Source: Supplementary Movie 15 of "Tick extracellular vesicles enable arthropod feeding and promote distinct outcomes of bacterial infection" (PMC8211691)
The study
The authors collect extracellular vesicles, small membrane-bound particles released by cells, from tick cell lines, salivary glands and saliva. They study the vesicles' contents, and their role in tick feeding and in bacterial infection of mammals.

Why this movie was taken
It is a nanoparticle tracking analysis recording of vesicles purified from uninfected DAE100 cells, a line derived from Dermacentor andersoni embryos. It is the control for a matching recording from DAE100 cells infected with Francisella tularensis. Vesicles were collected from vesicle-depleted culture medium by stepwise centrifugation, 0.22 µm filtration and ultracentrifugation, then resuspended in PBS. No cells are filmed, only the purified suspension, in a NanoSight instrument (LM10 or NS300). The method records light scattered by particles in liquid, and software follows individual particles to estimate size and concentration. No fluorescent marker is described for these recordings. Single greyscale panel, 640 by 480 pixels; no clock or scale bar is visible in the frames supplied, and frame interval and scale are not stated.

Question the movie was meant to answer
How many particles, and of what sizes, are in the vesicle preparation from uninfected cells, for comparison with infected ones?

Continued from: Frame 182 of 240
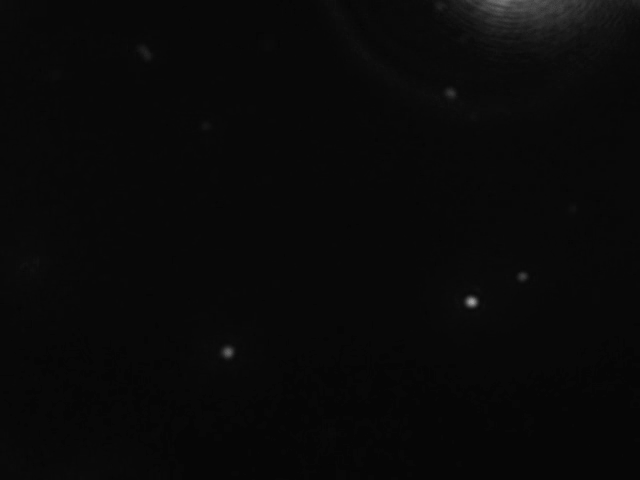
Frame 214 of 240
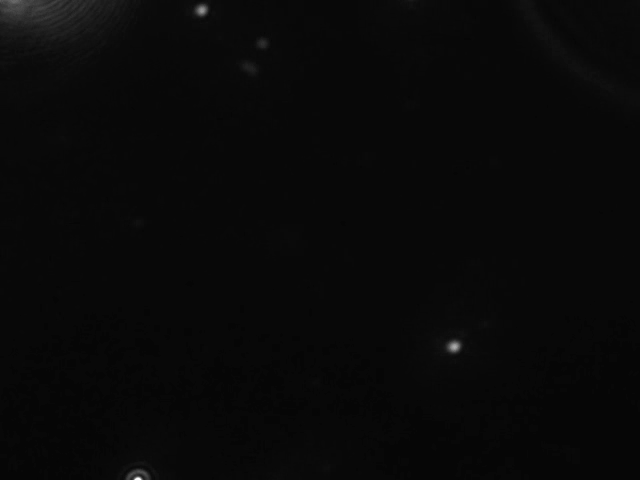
Brownian motion now reverses a lead within the vesicle suspension while bulk flow carries everything downstream. The neighbour that had nearly stalled covers about 7% of the field width in roughly five frames, against 4% for the compact particle ahead, and closes much of their gap before both exit. That reversal favours random kicks over the local flow difference I left open. The lower compact particle advances about 35% and the outer ring about 31%, so flow still dominates longer paths.

The lower particle brightens sharply only at the end, probably through changed focus or illumination. A faint companion emerges beside it mid-field and keeps pace, but their sideways spacing changes, so binding is not shown. Near the upper edge, two particles come so close that their track identities become uncertain.

Another glaring object and a ringed one enter upstream. Because these cells are uninfected, such objects in the infected preparation would not by themselves indicate Francisella infection.

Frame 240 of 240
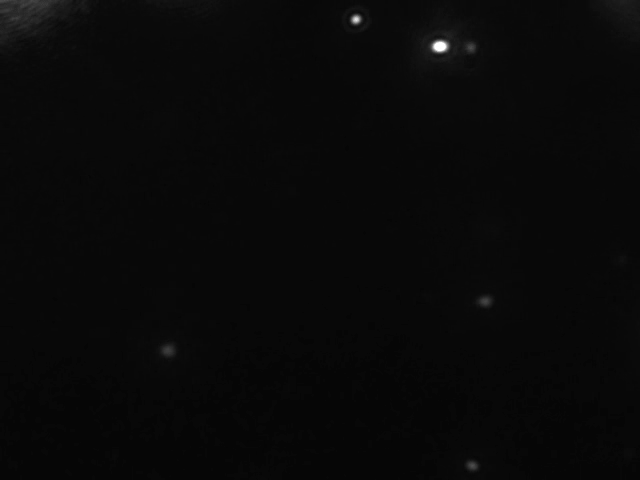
Bulk flow carries the vesicle suspension another 23 to 32% of the field width for most long tracks, while Brownian motion still reorders neighbours. The close pair near the upper edge trades the lead early on, then one member brightens until its glare hides the other. A dim scatterer finally reappears ahead of it, but whether it is the same particle cannot be known.

A small particle in mid-suspension advances, almost stalls for about ten frames, then moves on with the flow again over the last few frames as it fades. Brownian kicks against the flow could do this, and its release argues against its being stuck to a surface, though a substituted particle is also possible. Others sharpen mid-field, and one upstream brightens only at the end, consistent with continuing exchange through the lit, focused layer.

The lower compact particle also flares before exiting, masking its companion, so even an initially compact scatterer can hide small vesicles. The recording ends with the flow still turning over a sparse population. It supports a tracked, drift-corrected baseline, but by eye gives neither vesicle size nor concentration.

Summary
Uninfected DAE100 tick cells released the vesicles, but only a purified suspension is filmed, so release itself is not seen. Two physical processes move the particles. A steady bulk flow carries them one way at about 0.9% of the field width per frame throughout, and thermal collisions add steps of about 0.6% per frame in each direction. These steps are uncorrelated between particles, as Brownian motion should be, and they explain most of the brief leads and lags; lasting speed differences are at most about a tenth of the flow. From frames 120 to 148, particles of very different brightness advanced 26 to 27% of the field width. Single steps in frames 149 to 152 exposed Brownian motion: one dim particle almost stalled, strayed sideways, then moved on. Particles also appeared or faded mid-field (frames 63, 182 and 240), probably by crossing the faces of the lit, focused layer. Large saturated objects, probably aggregates or contaminants, recurred and flared or dimmed, hiding faint neighbours. Through frame 240 the population stayed sparse and kept turning over, without evidence of vesicle release, fusion or breakdown.

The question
The movie answers this only partly. It shows a sparse, mobile suspension, with about ten evident scatterers in frames 1 and 63, about six to eight in frames 150 and 240, and about nine on average. These counts miss particles too dim or hidden by glare, and they are below the 20 to 60 per field advised for vesicle tracking [PMC3760643], so a size distribution from one such clip would be imprecise. They are not concentrations, which need the observed volume, dilution and repeat fields. With no scale or frame interval stated, sizes stay unknown; with values reported for similar instruments (about 0.17 µm per pixel and 25 frames per second [PMC5543194]), the typical step would mean a diameter of very roughly 100 nm, which is a guess. In the matching recording from Francisella-infected cells (Supplementary Movie 16), the same counting finds about ten times as many scatterers per frame, with nearly the same flow and step size. So many more particles, but similar mobility, were in view. Without dilutions, settings and replicates, this does not show that infection raises release: another uninfected DAE100 recording (Supplementary Movie 3) also holds several times more particles than this one. Scattering cannot prove that particles are vesicles.

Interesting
First, very bright, ringed objects recur despite 0.22 µm filtration (frames 1, 63, 104 and 214). Two of the three followed longest wander only about a third as fast as compact particles, so they are probably about three times larger in hydrodynamic diameter; the other was inconclusive. Vesicles may clump during pelleting, which came after filtration, or these may be contaminants. I am confident that they recur, but unsure what they are. Cryo-electron microscopy before and after pelleting, with vesicle-free medium processed identically, would test this.

Second, outside those objects, brightness did not predict mobility: the brightest compact particles diffused no more slowly than dim ones. Focus and depth in the beam probably explain much of this, but vesicles of similar size could differ in cargo density or protein coat. My confidence in a biological cause is low. Single-vesicle flow cytometry, density gradients and detergent treatment could separate membrane vesicles from protein particles.

Third, close neighbours occur, but the pair in frame 1 separated by frame 17, and the companion in frame 214 changed spacing. Chance overlap is likeliest; weak tethering is speculative. Dilution series and tests for correlated Brownian steps would distinguish them.

